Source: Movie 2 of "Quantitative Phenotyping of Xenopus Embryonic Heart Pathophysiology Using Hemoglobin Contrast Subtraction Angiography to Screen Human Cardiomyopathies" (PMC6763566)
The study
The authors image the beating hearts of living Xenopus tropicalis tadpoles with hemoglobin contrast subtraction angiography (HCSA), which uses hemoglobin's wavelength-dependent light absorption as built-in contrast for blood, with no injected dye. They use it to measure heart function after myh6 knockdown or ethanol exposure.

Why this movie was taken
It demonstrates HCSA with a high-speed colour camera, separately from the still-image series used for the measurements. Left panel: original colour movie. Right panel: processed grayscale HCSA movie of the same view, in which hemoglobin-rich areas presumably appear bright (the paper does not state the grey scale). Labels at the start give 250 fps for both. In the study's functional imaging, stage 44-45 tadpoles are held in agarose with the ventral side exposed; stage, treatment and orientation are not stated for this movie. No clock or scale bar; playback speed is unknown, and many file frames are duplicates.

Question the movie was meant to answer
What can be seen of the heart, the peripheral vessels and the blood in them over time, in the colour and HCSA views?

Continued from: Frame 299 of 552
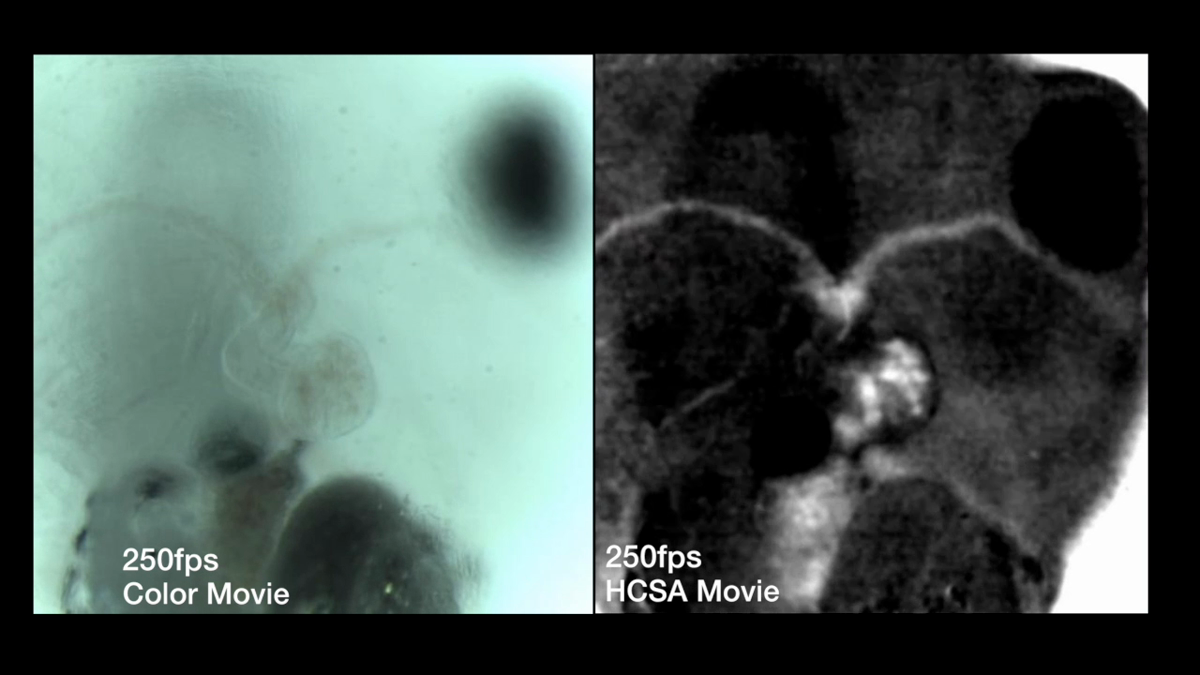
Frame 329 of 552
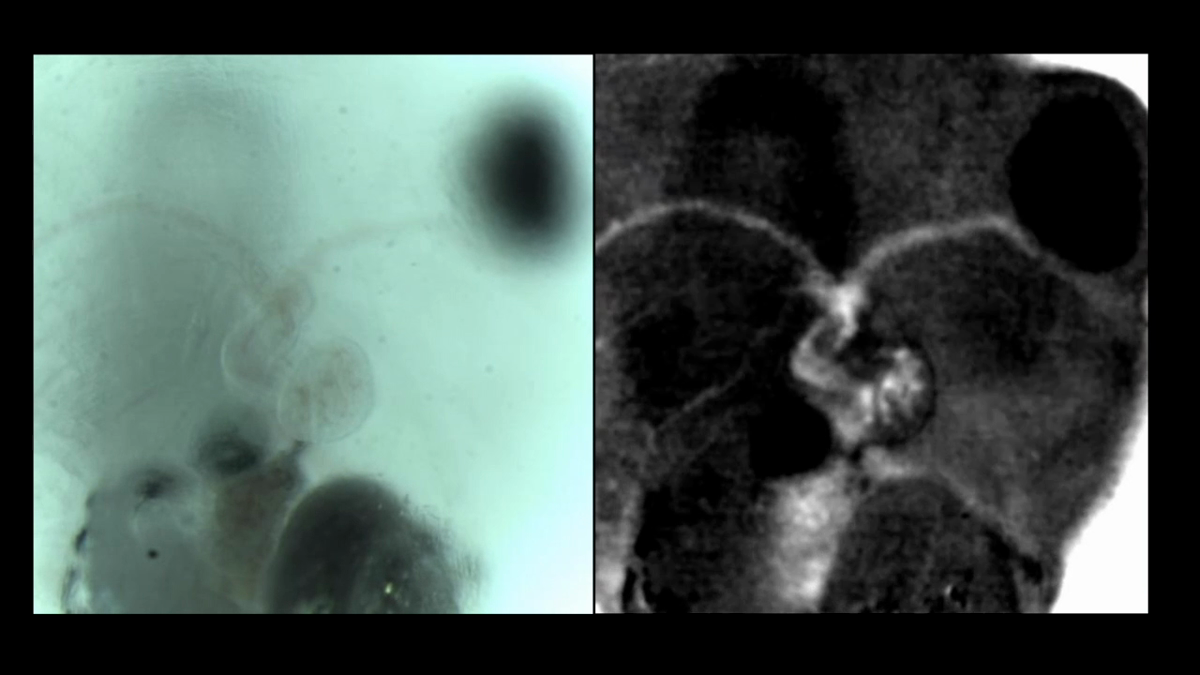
The ventricle tops up, pauses full, then begins its fourth ejection. During the pause, the last tail of outflow blood retreats into a compact spot at the arterial junction. The outflow tract stays bloodless between this spot and the ventricle, while its wall remains visible in colour and has drawn inward. This fits a lumen held nearly closed by contraction, thick walls or cushions.

Just before ejection, the blood at the ventricular base broadens toward the lower pool as a faint band that stays separate from the outflow stream, probably blood from the sinus venosus entering a relaxing atrium. Blood then quickly joins ventricle to arterial junction, first mainly along the outer bend of the outflow tract, and widens around the same dark core. The ventricle drains along its whole free wall while the central spaces and basal strand lag, as in the third beat. Its outline changes little, and ejection is incomplete.

Ejection starts about 90 movie frames after the previous one, matching the spacing of the fillings and supporting a steady rhythm. The arches stay filled, with no clear pulse.

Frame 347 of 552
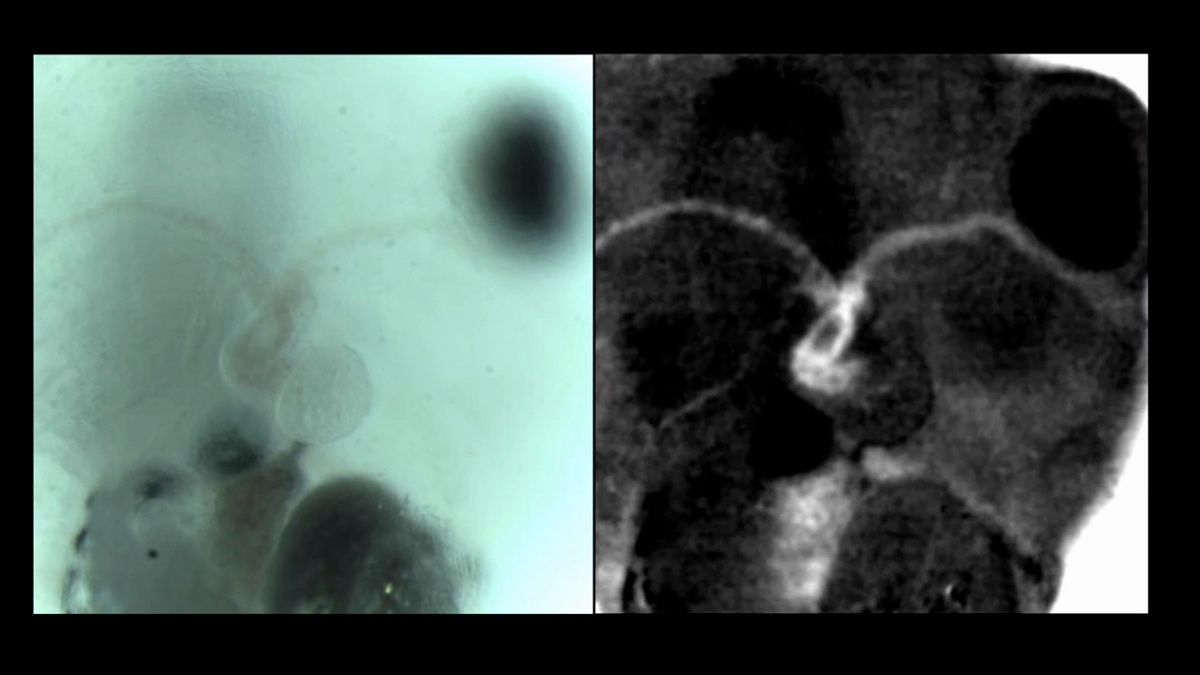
The ventricle completes its fourth ejection, driving nearly all its visible blood toward the outflow tract. Emptying continues from the free wall inward: the last blood breaks into thin central strands beside the outflow tract, which fade by the end. The headward free wall has drawn in by about a tenth of the chamber's length, while the wall striations become clearer in colour as hemoglobin leaves. Contracting trabeculae have therefore probably closed the spaces between them, letting the chamber empty with modest inward movement of its outer wall.

The outflow tract fills as the ventricle drains. Blood now forms a closed ring around the dark core, supporting a solid fold or cushion inside the lumen. The lower pool brightens and broadens toward the ventricle while the spot at the ventricular base fades, a few frames later than the ventricle itself. This fits venous blood moving from the sinus venosus into an atrium behind the outflow tract, with blood in a distended proximal outflow tract probably adding to the pool. The vein beside the liver and both arches stay filled, without a clear pulse that would show ejected blood travelling along the arteries.

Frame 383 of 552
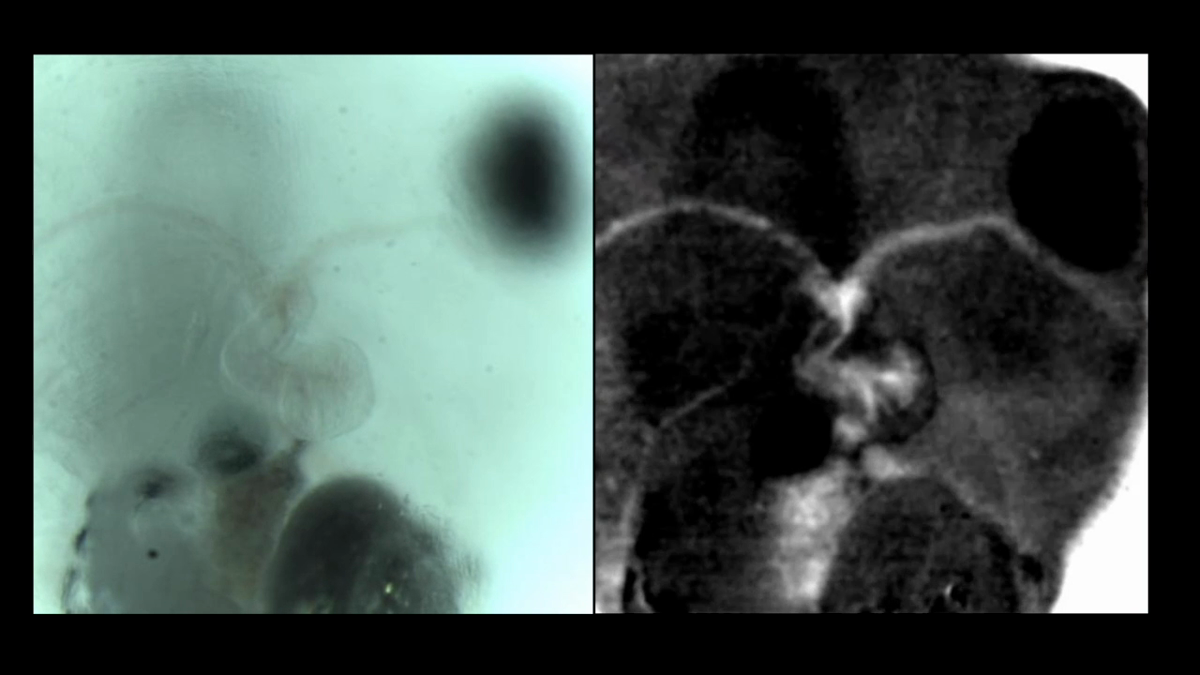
The ventricle stays nearly empty for most of this interval, then fills rapidly for a fifth beat, about 90 movie frames after the previous filling, so the rhythm remains steady. While it waits, the lower pool broadens toward it and the spot at its base reappears and strengthens. That spot gains blood before the main inflow, so it is probably an upstream sinus venosus or atrium, with little contribution from the ventricle at this stage. The ventricle's outline starts to widen slightly and a faint haze appears in it before the surge, so the muscle is probably beginning to relax.

The pool then empties as blood fans out between the trabeculae, fitting atrial contraction. Blood reaches the central spaces first and leaves the liver-side rim dark, probably because that region lies far from the inlet.

The ring around the outflow core thins before the surge, then collapses to faint strands while the arterial junction stays bright. This fits delayed outflow contraction, although some backflow remains possible. The arches stay filled.

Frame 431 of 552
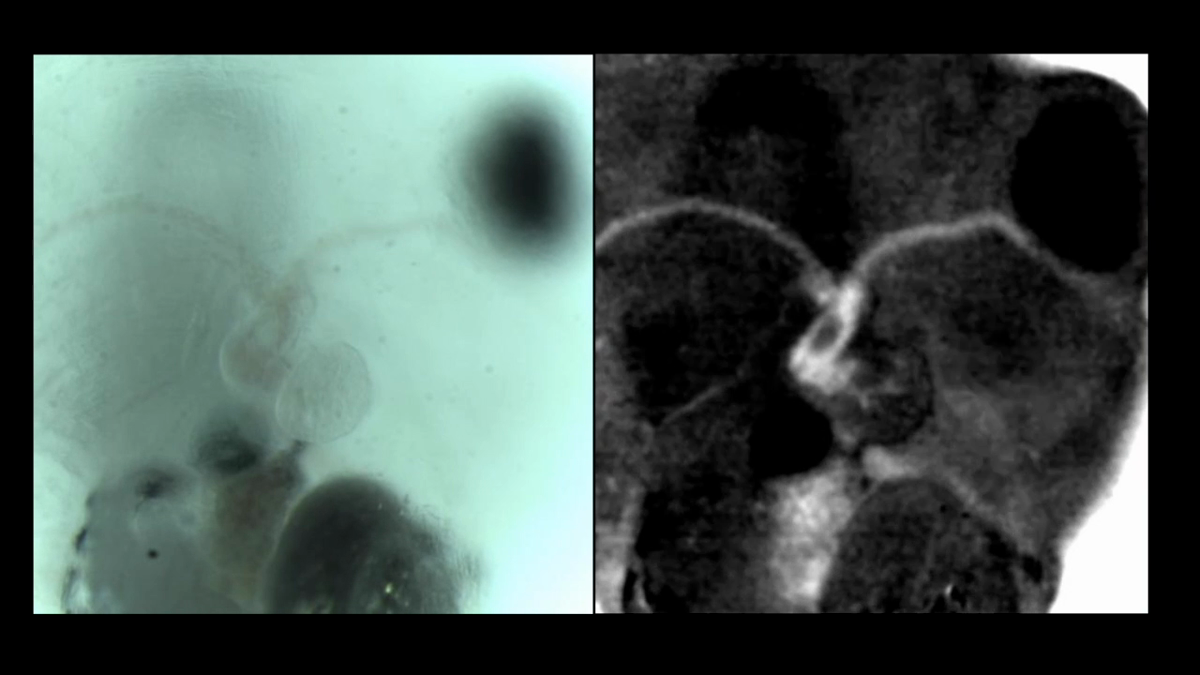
The ventricle completes its fifth filling, holds the load, and ejects nearly all of it. Most blood arrives early, then the chamber stays full as the last outflow blood retreats to the arterial junction. Ejection begins about 25 to 30 movie frames after the main inflow, nearly a third of the 90-frame cycle. If atrial contraction drives that inflow, the pause probably reflects slow conduction through the atrioventricular canal, whose slow-conducting muscle is conserved in Xenopus (PMC3439475) and lets filling finish before the ventricle contracts.

Blood enters the cleared outflow tract as two thin streams, which thicken into a closed ring around the dark core. The ventricle empties along its whole free wall at about the same time, and the central strands clear last; this third repeat makes emptying toward the centre a stable feature.

The spot at the ventricular base stays bright through filling and fades only late in ejection, after most ventricular blood has left and while the lower pool is filling. This lag fits a sinus venosus emptying into the atrium better than blood in the ventricle itself. The arches stay filled, without a clear pulse.

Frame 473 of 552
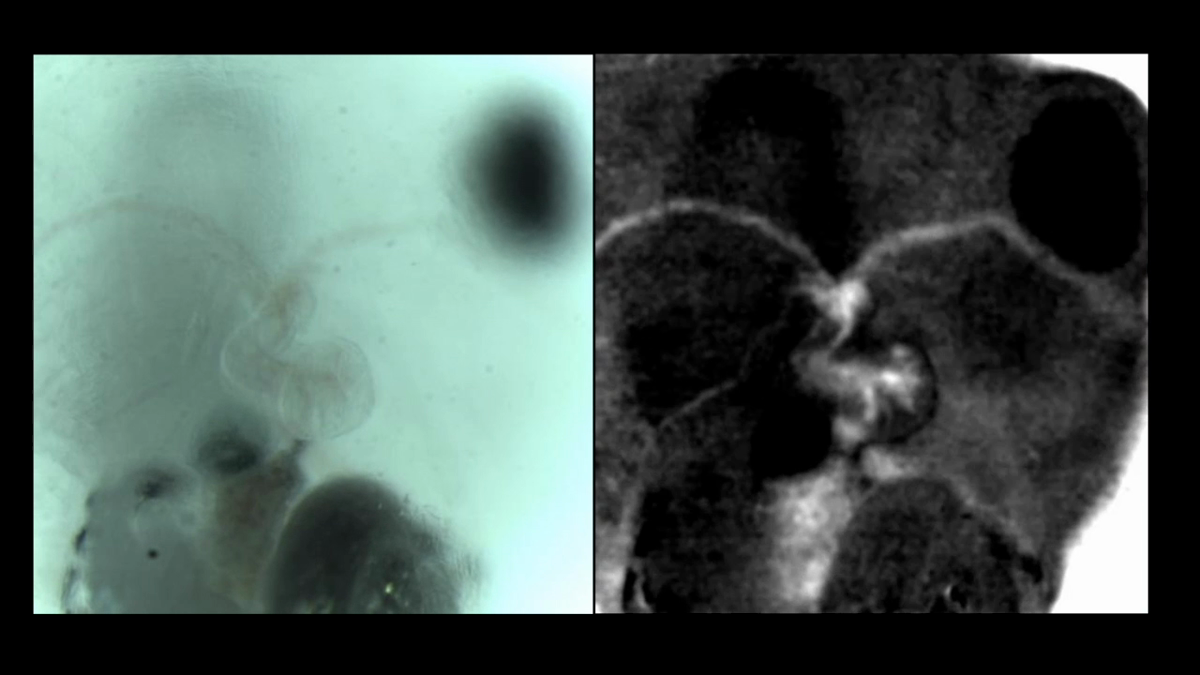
The ventricle clears its last blood, stays empty, then fills rapidly for a sixth beat, again about 90 movie frames after the previous filling. During most of the hold its outline stays compact and almost no blood enters, although a full pool lies against it. The muscle is therefore probably still contracted or only slowly relaxing, with the atrioventricular opening closed; long action potentials are typical of amphibian ventricles. The headward wall moves outward slightly just before blood enters, probably the start of relaxation.

Blood meanwhile collects upstream. The spot at the ventricular base fades with the last ejection, then returns and strengthens while the ventricle is empty, so it is probably sinus venosus or another venous chamber refilling from the body.

The lower pool then drains as blood branches between the trabeculae, leaving the liver-side rim dark. The ring around the outflow core shrinks to a strand below the bright arterial junction, fitting delayed outflow contraction, though backflow remains possible. The arches stay filled.

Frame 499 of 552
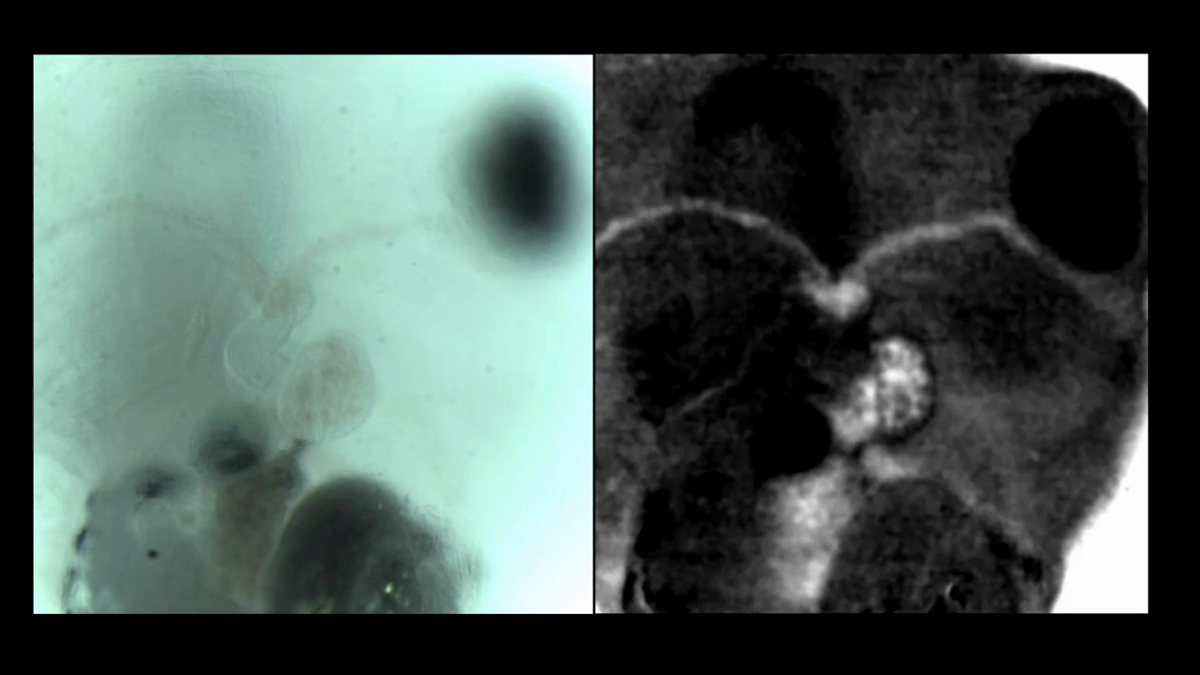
The ventricle completes its sixth filling and holds that load, with no clear ejection yet. Most of the transfer is fast: the tongue of blood withdraws from the neighbouring pool into the chamber early on, and blood reaches the liver-side spaces last. The bright and dark mesh then keeps nearly the same pattern through the hold, so it probably maps fixed spaces between trabeculae rather than clumps of drifting red cells.

The outflow tract meanwhile finishes clearing, as its last strand retreats to the arterial junction well after the ventricle is full. Its contraction therefore probably outlasts filling, which would help keep arterial blood from returning.

The lower pool stays dark through the hold, so the atrium probably stays emptied after it has filled the ventricle. Blood at the ventricular base keeps accumulating and, near the end, spreads faintly toward the pool outside the outlines of ventricle and outflow tract. This is probably the sinus venosus beginning to refill a relaxing atrium just before the ventricle contracts. The arches remain filled, without a clear pulse.

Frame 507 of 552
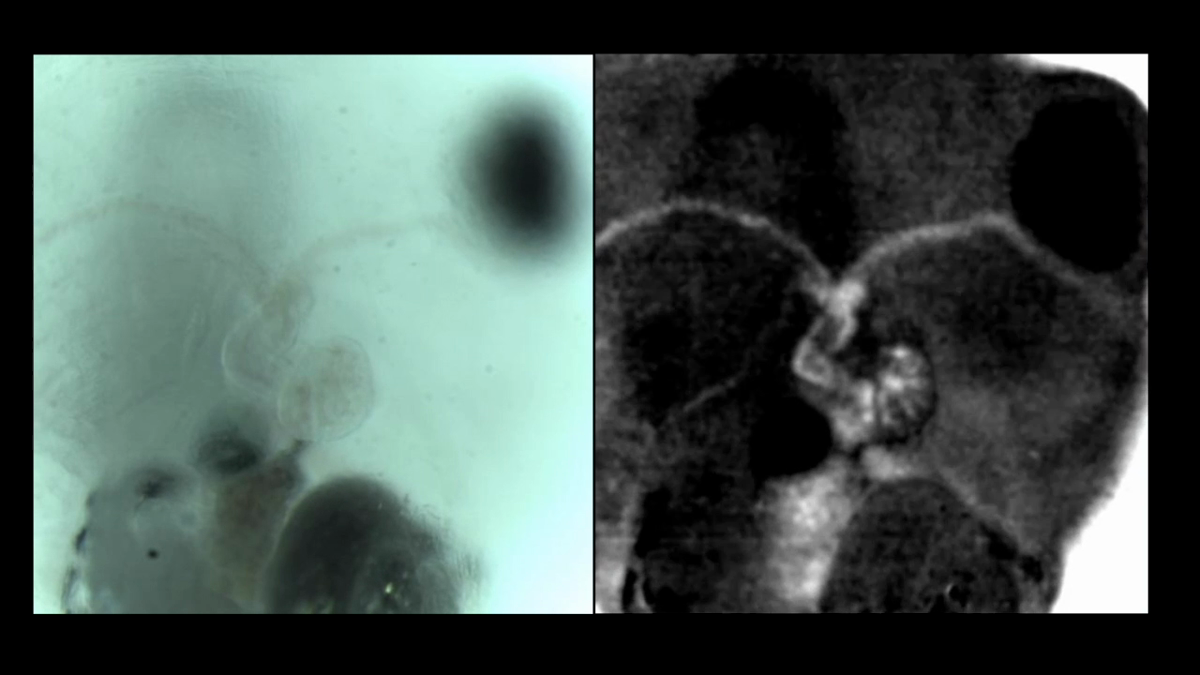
The ventricle begins its sixth ejection, about 90 movie frames after the fifth, and its trabeculae appear to squeeze blood inward. The broad mesh of hemoglobin sharpens into narrow spokes converging on the centre and base, while the dark rim widens all along the free wall, on the headward as well as the liver side. The outer outline barely changes yet, so muscular ridges are probably thickening and closing the spaces between them, rather than the whole wall collapsing inward.

The outflow tract opens almost at once. A faint thread of blood follows its outer bend from ventricle to arterial junction, a second strand joins on the inner side, and both brighten into a loop around the dark core. The bend fills as part of these streams while the ventricle drains, so it is mainly outflow tract at this phase. A separate, fainter band below it runs from the blood at the ventricular base toward the pool and is probably an atrium refilling. Much blood remains in the ventricle, and the arches stay filled without a clear pulse.

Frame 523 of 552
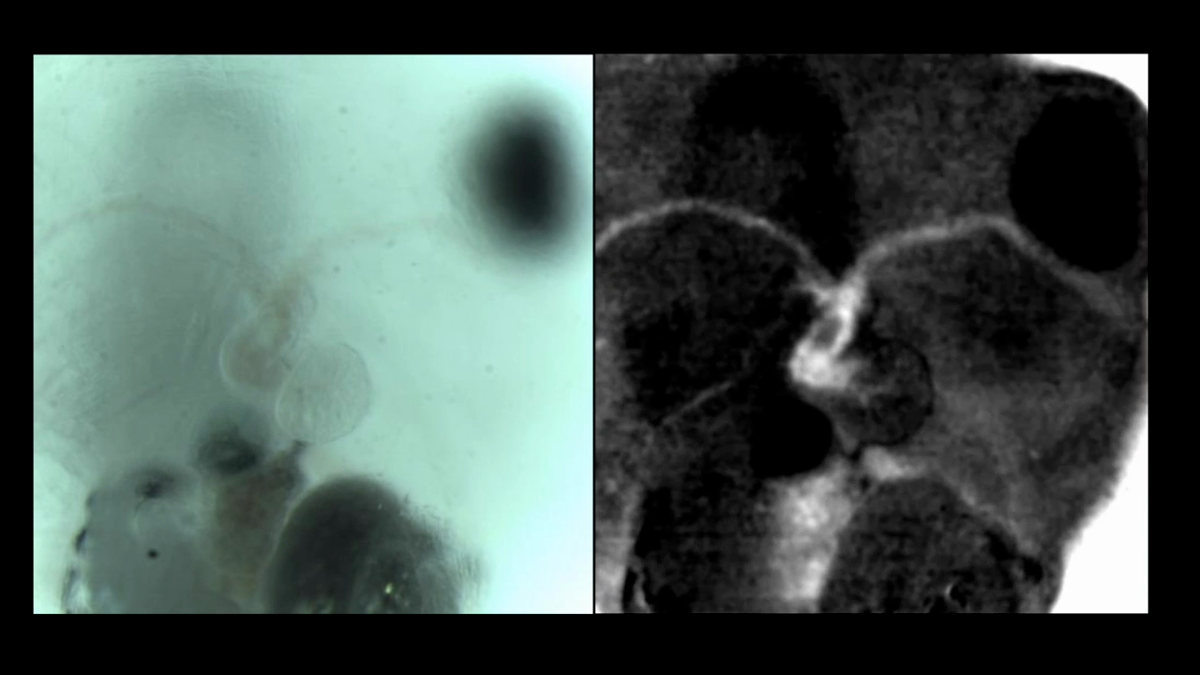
The ventricle finishes its sixth ejection, ending nearly bloodless and back in the state that opened the movie. The spokes of blood between the trabeculae thin and break up along the free wall, while central strands drain last toward the outflow tract. Most of the emptying takes about 20 movie frames, and the whole ejection between a quarter and a third of the 90-frame cycle. The outer outline shrinks modestly, mainly as the headward free wall draws in, as expected if trabeculae close the spaces between them.

The outflow tract takes up this blood as a thick ring around its dark core, and its lower part in colour becomes wider and blood-tinted as its outer wall moves outward. It is probably being stretched, storing part of the stroke to release later as its wall contracts. The lower pool keeps broadening toward the ventricle when little ventricular blood remains, and the basal spot fades over the same frames, so venous blood is probably passing from the sinus venosus into the atrium. The vein and arches stay filled without a clear pulse.

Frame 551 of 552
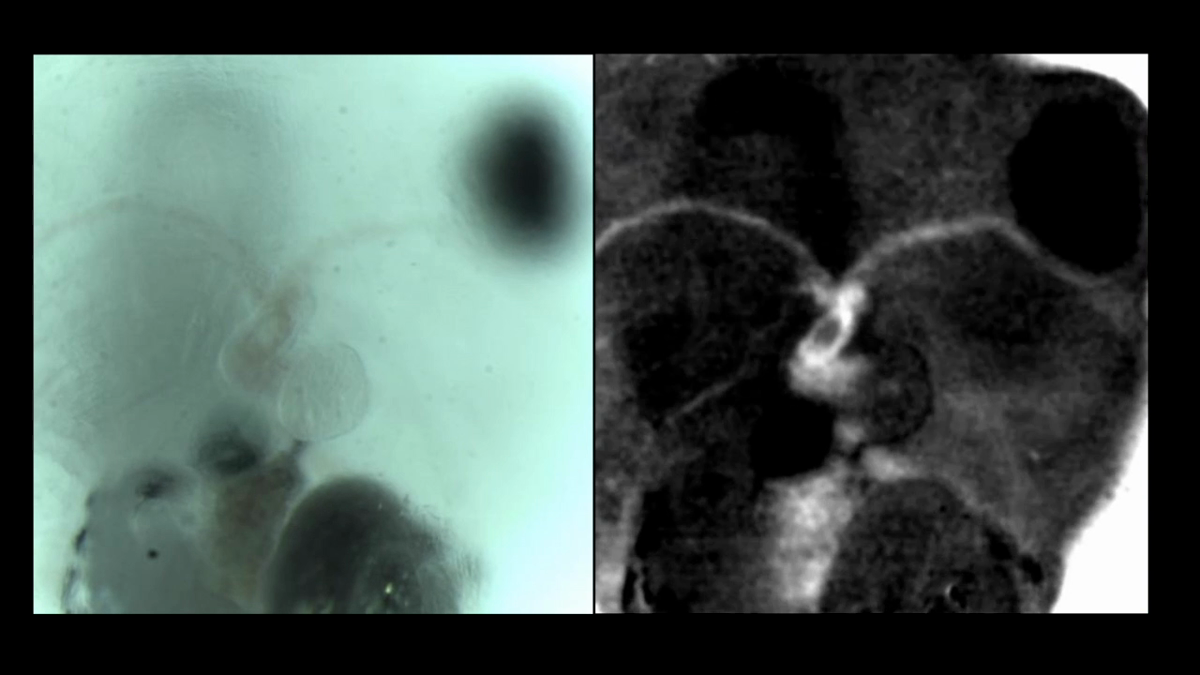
The ventricle expels its last strands of blood and stays nearly empty while blood collects upstream for a seventh filling. Its outline remains compact, even slightly smaller than during late ejection, so the muscle is probably still contracted for much of this hold. Only a faint haze enters the centre late on, as it did before the fifth filling, and the headward wall has by then moved out very slightly, perhaps as the muscle begins to relax.

The spot at the ventricular base, lost after ejection, returns and strengthens while the ventricle is dark, supporting a sinus venosus or atrium refilling there. The lower pool stays broad against the ventricle, whereas the outflow ring narrows slightly around its core, probably as the stretched wall starts to recoil or contract.

The movie ends before the surge, which the 90-frame rhythm would place just beyond it. The arches remain filled, but HCSA has shown blood there without resolving its flow.

